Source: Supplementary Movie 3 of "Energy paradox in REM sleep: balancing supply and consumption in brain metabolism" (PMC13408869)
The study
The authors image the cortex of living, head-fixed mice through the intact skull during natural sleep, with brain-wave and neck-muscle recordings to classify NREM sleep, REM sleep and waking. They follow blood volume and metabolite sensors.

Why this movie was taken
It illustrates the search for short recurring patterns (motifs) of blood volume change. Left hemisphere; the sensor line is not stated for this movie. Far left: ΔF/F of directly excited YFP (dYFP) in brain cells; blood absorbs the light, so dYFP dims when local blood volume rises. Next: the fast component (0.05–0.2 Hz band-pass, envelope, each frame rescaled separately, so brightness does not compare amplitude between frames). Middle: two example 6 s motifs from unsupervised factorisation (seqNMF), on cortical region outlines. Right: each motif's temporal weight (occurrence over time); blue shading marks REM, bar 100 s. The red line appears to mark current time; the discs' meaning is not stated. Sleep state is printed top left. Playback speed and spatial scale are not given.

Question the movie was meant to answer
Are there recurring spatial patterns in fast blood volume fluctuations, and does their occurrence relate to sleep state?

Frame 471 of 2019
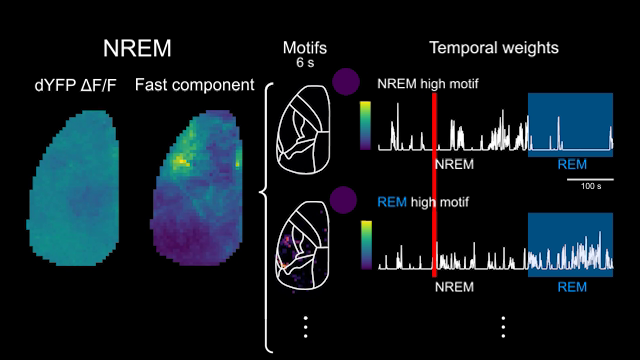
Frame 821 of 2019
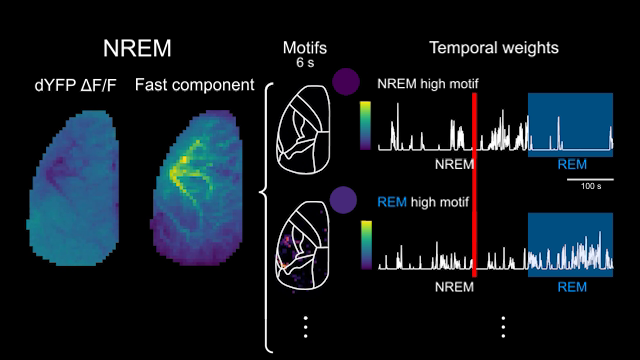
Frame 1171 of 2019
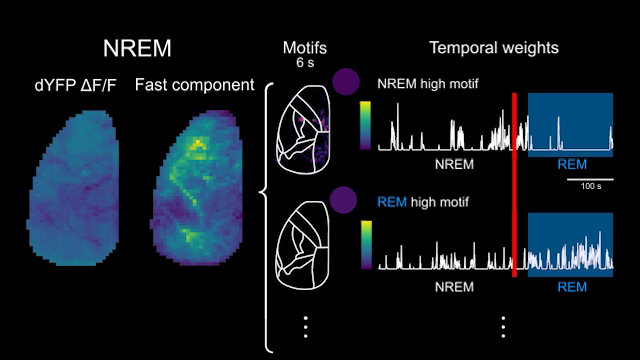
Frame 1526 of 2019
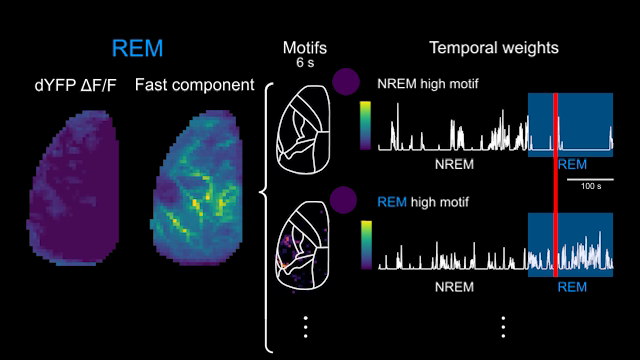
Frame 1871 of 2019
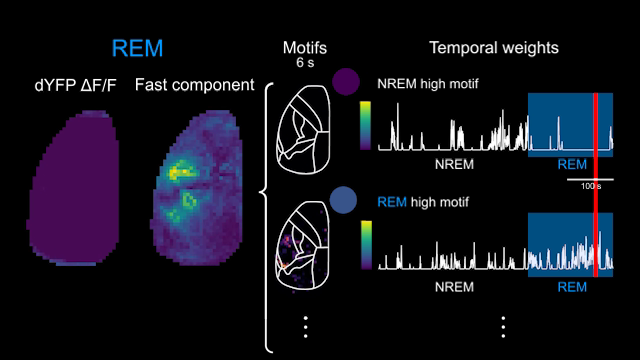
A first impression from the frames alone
Posteromedial events cluster before REM, and the same territory fills first. Seen: the NREM-high weight has its densest run from about 247 s to the REM label, with posterior branches in the fast map (frames 1094, 1210). dYFP is dimmest posteriorly at 1210 and 1267, and lateral and anterior cortex follow at about 1325-1382. Known: retrosplenial and visual calcium activity becomes more frequent before REM in mice (PMC9653484). Inference: the 'NREM-high' motif may partly mark the approach to REM rather than NREM in general, and posterior cortex may lead the haemodynamic transition. There is only one transition here, and Supplementary Movie 2 marks REM about 22 s earlier.

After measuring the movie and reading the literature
Back of cortex fills before the front
In this mouse, brief blood-volume events at the back of the cortex crowd into the last minute or so before REM sleep and that area then fills with blood before the front, but the authors already report both facts.

As this mouse nears REM sleep, short blood-volume events in posteromedial cortex become crowded, and the same territory then fills with blood ahead of the front. Both halves are visible. Both are also stated by the authors, so the finding is sound but not new. Two needed tests could not be run: failed transitions and motif weights in other recordings are not shown.

The printed weight of the posteromedial motif has its last dense run from about 236 to 317 s, ending at the REM label (319 s). The last 70 s average 17.4 against 6.3 earlier; p = 0.007, with a window chosen after looking. Shorter windows are not enriched, and there is no steady climb. This is 1 of 1 transition.

The motif map rescales every frame, so I checked Movie 2, the same recording without that step (r = 0.9998). In the last 75 s posteromedial fast amplitude is higher (53.7 against 38.4) but not significantly (p = 0.12), while anterior amplitude is lower. The weight follows posteromedial amplitude (r = 0.58) and even more the posterior-to-anterior ratio (0.66). Anterior quietening therefore contributes.

The slow filling has two steps. About 46 s before the label all regions dim together. Posteromedial cortex then separates, reaching a fixed level at -3 s, posterolateral at 12 s, mid-lateral at 20 s and anterior at 29 s. Across transitions, posterolateral cortex precedes anterior in 4 of 4, posteromedial precedes anterior in 3 of 4, and posteromedial is first in only 2 of 4.

Movie 2 marks REM 22 s earlier than Movie 3. With its label the 70 s crowding survives (p = 0.044) but the last 20 s are not enriched. In this example, 'just before REM' depends on the label.

The paper says occipital motifs rise in NREM and peak just before REM, with this motif as its example. It shows a shared first drop and then a posterior lead of about 15 s, and suggests retrosplenial cortex as a regulator of REM. Wang et al. earlier found occipital calcium activity increasing before REM and fewer transitions when it was inhibited.

A neuronal cause is inference here. The useful next test is to align motif weights to the first blood-volume drop across many entries and failed transitions.

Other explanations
1. Frame-wise normalisation lets the posterior motif win when anterior fluctuation falls. For: weight tracks the posteromedial/anterior ratio (r = 0.66), anterior amplitude is lower in the last 75 s (25.9 against 39.2), and the absolute posteromedial rise is not significant. Against: weight also tracks absolute posteromedial amplitude (0.58) and not anterior amplitude (-0.12). As a contributor about 0.5; as the sole cause of the crowding about 0.15.
2. The slow drop leaks into the 0.05-0.2 Hz band. For: the first drop is steep (-46 s). Against: weight is already 22.0 at 240-273 s, before the drop, and 8.7 at 273-297 s during it. About 0.1.
3. Late REM label, so part of the run belongs to REM. For: Movie 2, in register, changes label at frame 1201, 22 s earlier. With that label the last 70 s still stand out (14.3 against 5.9, p = 0.044) but the last 20 s do not (6.4 against 8.0, p = 0.42) and the last 40 s do not reach significance (p = 0.11). The crowding survives; 'peaks just before REM' becomes label-dependent in this episode. About 0.2.
4. Chance burst. For: smaller clusters earlier, post hoc window. Against: the authors state the same pattern across episodes. About 0.05.
5. Clipped colours make posterior look first. Against: the order holds above the floor. About 0.03.

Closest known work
Nearest outside the source: PMC9653484 (opened), cortex-wide calcium in mice. Occipital/retrosplenial REM-like states increase over the 20 s before REM, and occipital inhibition suppresses NREM-to-REM transitions. Same territory and approach to REM; differs in being neuronal calcium, not blood volume. The source PMC13408869 (opened) reports the blood-volume version itself. PMC9705305 (opened), ultrasound in rats: strong REM hyperaemia in retrosplenial and cingulate cortex; the passages read show no posterior-to-anterior cortical wave before REM. PMC6299136 and PMC7758068 were seen only as search abstracts. Left as new: nothing in the finding itself; only the label mismatch and the weight's dip during the first drop, both in one recording.

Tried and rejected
Movie 2 as a replicate: same recording. A steady climb of the weight: not seen. Retrosplenial cortex always first: rejected, 2 of 4. A significant rise in absolute posteromedial fast amplitude: not found (p = 0.12). Half-decay times in Movie 3: dropped because of clipping. The first time scale for Movies 4 and 5 used the wrong line and was replaced from the 100 s bars.

